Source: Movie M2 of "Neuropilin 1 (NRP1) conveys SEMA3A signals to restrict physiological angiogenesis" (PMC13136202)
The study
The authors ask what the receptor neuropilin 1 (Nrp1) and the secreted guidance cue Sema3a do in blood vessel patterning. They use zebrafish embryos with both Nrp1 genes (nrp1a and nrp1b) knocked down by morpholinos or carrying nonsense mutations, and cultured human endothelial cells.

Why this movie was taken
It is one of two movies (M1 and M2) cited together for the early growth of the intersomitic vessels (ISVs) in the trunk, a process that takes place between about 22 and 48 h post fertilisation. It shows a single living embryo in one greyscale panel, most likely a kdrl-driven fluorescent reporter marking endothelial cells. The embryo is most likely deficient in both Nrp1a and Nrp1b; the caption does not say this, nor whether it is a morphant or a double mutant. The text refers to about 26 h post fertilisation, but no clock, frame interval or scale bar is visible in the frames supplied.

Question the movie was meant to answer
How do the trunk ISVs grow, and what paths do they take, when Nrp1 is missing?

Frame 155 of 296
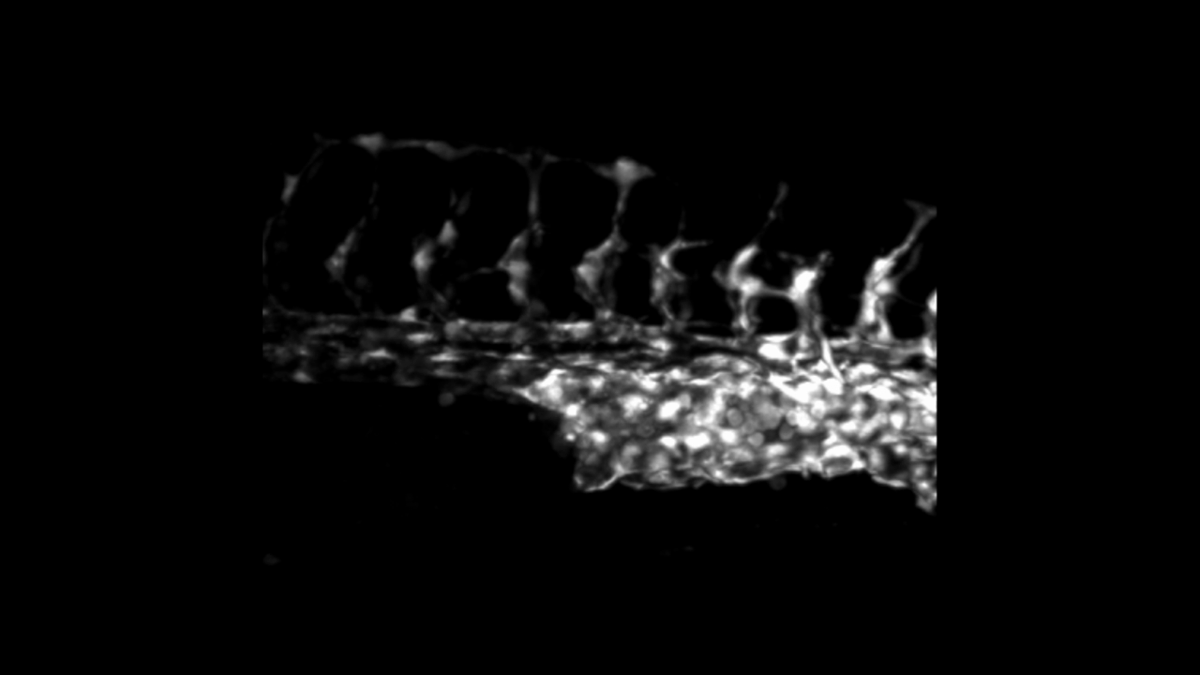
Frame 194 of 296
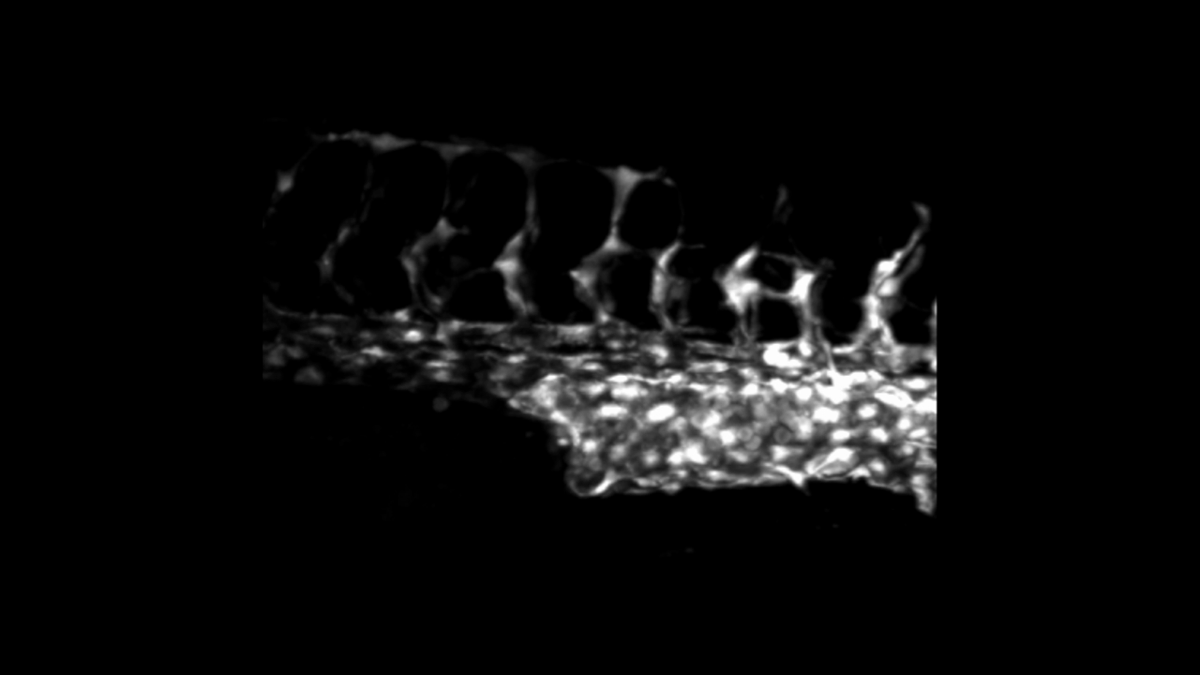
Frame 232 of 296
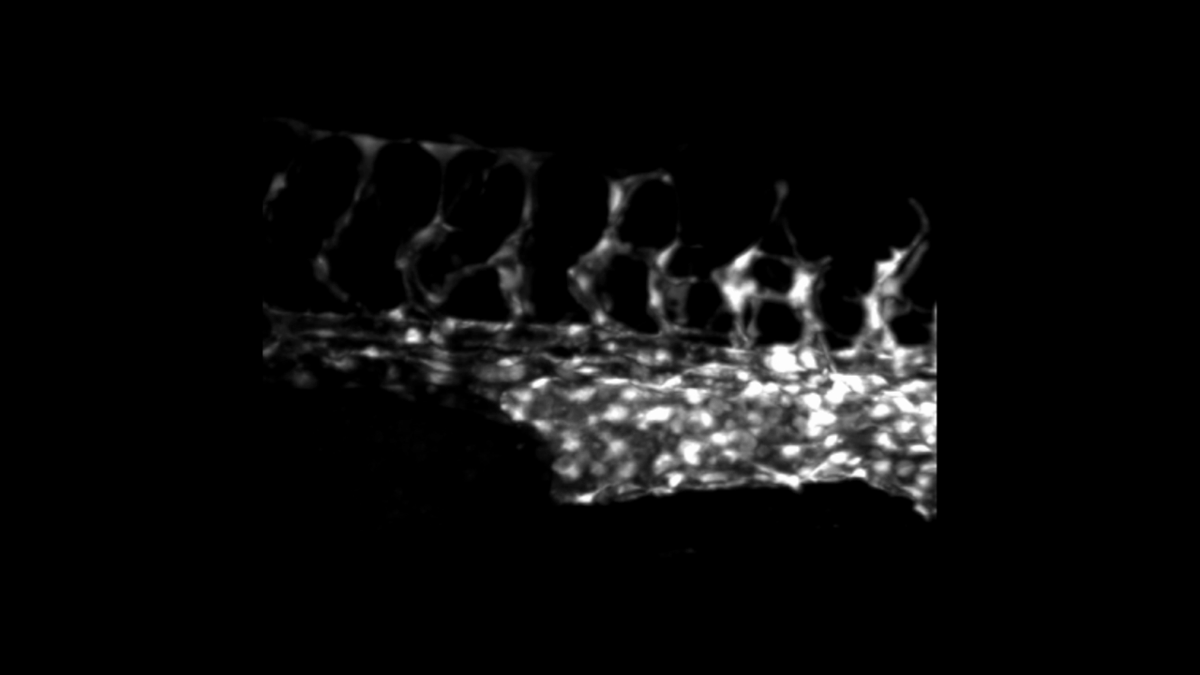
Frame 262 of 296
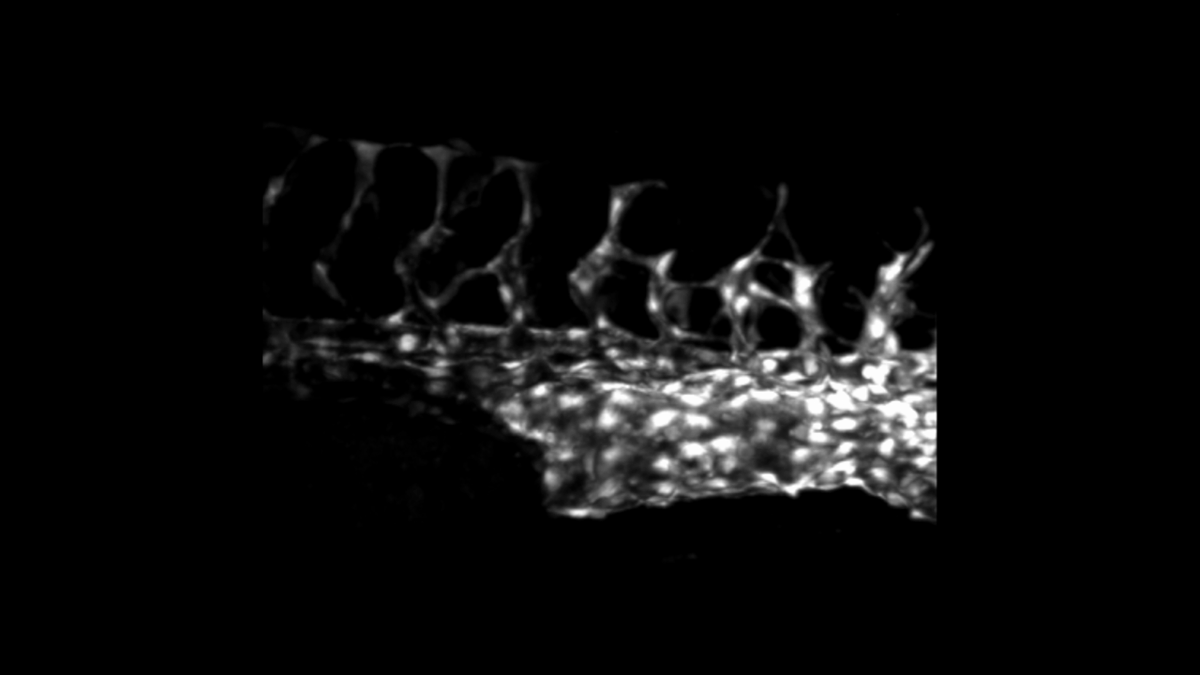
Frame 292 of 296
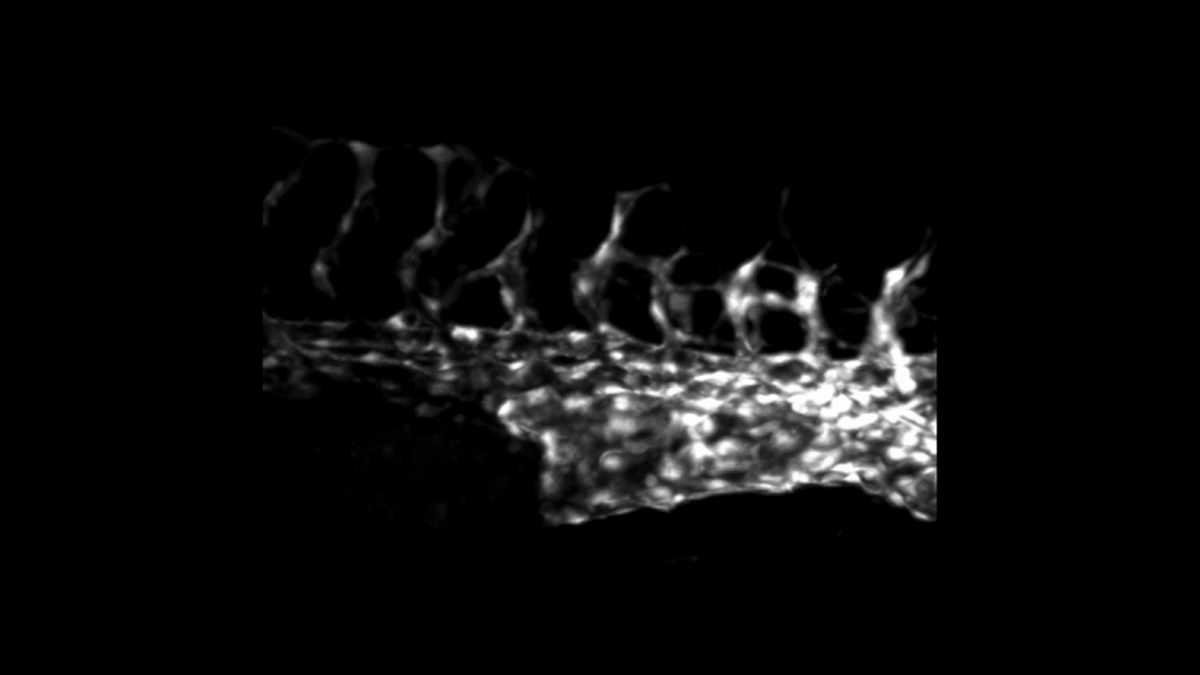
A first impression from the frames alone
An endothelial cell body appears to move out of a sprout and into the ectopic bridge, which swings from diagonal to level. Seen: the forward sprout carries one large bright mass until about frame 250. That mass splits at 258-262, a diagonal strand appears, a bright body sits within the strand at 275-283, and by 292 the bridge is a thick level rung. Inference: the ectopic link recruits a whole cell and becomes a multicellular vessel segment, instead of remaining a filopodial tether. That would explain why it outlasts roof links, and would take cells that might otherwise climb.

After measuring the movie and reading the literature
Wrongly placed vessel bridge gains a cell
In a zebrafish embryo lacking Nrp1, one misplaced bridge between two neighbouring trunk vessels gains a bright, cell-sized body, and in a second such embryo with labelled nuclei one of two bridges is entered by the nucleus of a recently divided vessel cell.

Whether a cell entered the bridge in this movie cannot be proved here: the embryo carries a membrane reporter and no nuclear label. In the matching two-colour movie, red brightness follows nuclei only weakly and not at all for the bridge nucleus.

When Nrp1 is missing, trunk vessels join their neighbours by ectopic bridges. The first reader thought an endothelial cell leaves a sprout and enters one of them. The movie holds 69 distinct images repeated 4-5 times. Between 251 and 263 the forward sprout's bright mass breaks into three parts, and from 272 a bright body sits in the bridge to the end. Its contrast rises from 1.6 to 3.2 and ends at 2.2. The donor mass falls while the partner does not. Several measurements go the other way: a weaker spot sat there from 238, the donor mass recovers, the bridge had been moderately bright earlier, and local sharpness peaks during the split. The "swing" is mainly a change of attachment. The body is seen in 1 of 5 links.

M4, another double mutant, supplies the nuclear label. A basal nucleus divides at frames 17-21. One daughter reaches the root of an existing filament, waits until about frame 43, stretches into it and settles mid-bridge. The strand broadens with a membrane-lined pocket behind it; that this is a lumen is inferred. The second bridge, on the same donor vessel's other side, persists with no nucleus in the frames viewed. So entry is seen in 1 of 2 bridges in one embryo. M1 and M3 show no full bridge and cannot test entry.

I put the cell-body reading of the main movie at 0.5, with brightening in place at 0.3. The idea that cell entry makes a bridge last is contradicted by the bridges that persist without one. The idea that it robs climbing cells has no support: the M4 donor reached the roof. Whether Nrp1 loss or extra division causes the entry is untested.

The paper reports bridges and extra divisions but, in the passages read, no cells entering bridges; Fig. 2d pictures the M4 nucleus at the root and later in the bridge, unmarked. Figs 1, 3, S1, S3 and S4 do not score it. Turning a filopodial contact into a cellular tube by rearrangement is standard in normal anastomosis. What is left is a new case of a known kind; scoring nuclei in bridges across the six imaged mutants would give its frequency.

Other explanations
1. Membrane pile-up or rounding of a cell already in the M2 bridge (brightening in place). For: spot at 766,292 from frame 238; membrane reporter; M4 nucleus adds no red contrast. Against: rise coincides with the split and the peeling fragment. About 0.3.
2. Overlap of left and right vessels in a projection. For: M1 shows a fainter second set beside each ISV; ISV7 in M2 has two legs. Against: drift 3 px or less, body stays on the strand for 6 time points. About 0.1. No z-stack to test it.
3. Division inside the mass at 255-263, with or without migration. For: it breaks into three; the M4 cell was a daughter of a division. Against: no division figure resolved. Not exclusive of the best explanation; cannot tell.
4. Blood cell. Against: stationary for 6 time points on the strand. About 0.04.
5. Focus, rotation or display change. For: ISV7-8 sharpness peaks at 276. Against: body remains after it falls. About 0.06.
Secondary claims: "cell entry explains why the bridge lasts" is contradicted by counts: 4 of 5 links in M2 and 1 of 2 in M4 persist over the frames viewed with no visible body or nucleus. "Takes cells that might climb" has no support: in M4 the donor ISV reached the roof and stayed joined, though the partner ISV did not reach it. Multicellularity and perfusion: untested.

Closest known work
Nearest opened paper: PMC13136202 (source), whose Fig. 2d pictures the nucleus in the M4 bridge without comment. Left as new: the frame-by-frame track (division, wait at the root, entry) and the count of 1 of 2 bridges.
PMC7387577 (opened, passages): review; filopodial contact, junctional rings, then cell rearrangement makes multicellular tubes in the DLAV. Same kind of process, at the normal site.
PMC8380458 (opened, passages): Rasip1; nuclei tracked into ISVs, division and cell pairing make multicellular ISVs. Normal site.
PMC11452176 (opened, passages): high glucose; ectopic sprouts connect to neighbouring ISVs in time-lapse with a membrane reporter; entry of nuclei not seen in the passages read.
Abstracts only, not opened: PMC4401640, PMC6119192, PMC6499541, PMC11856006 (nuclei aggregation in a similar two-colour line). A Plxnd1-mutant time-lapse paper that might show the same was not found by my searches.

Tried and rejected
Red brightness as a stand-in for nuclei: rejected. Drift, saturation or repeated frames as the cause of the body: rejected. Grey-level transfer from donor to bridge: does not hold cleanly. A rule that bridges gain cells: rejected by 4 of 5 links in M2 and 1 of 2 in M4. Cell entry as the reason a bridge lasts: rejected by the same counts. Backward M4 track with one threshold merged two nuclei at frames 29-35, so earlier frames were followed by eye. Micrometre distances not used, because the movie and figure scale bars appear not to agree. M1 and M3 as negative controls for cell entry: dropped, because they show no full bridge.

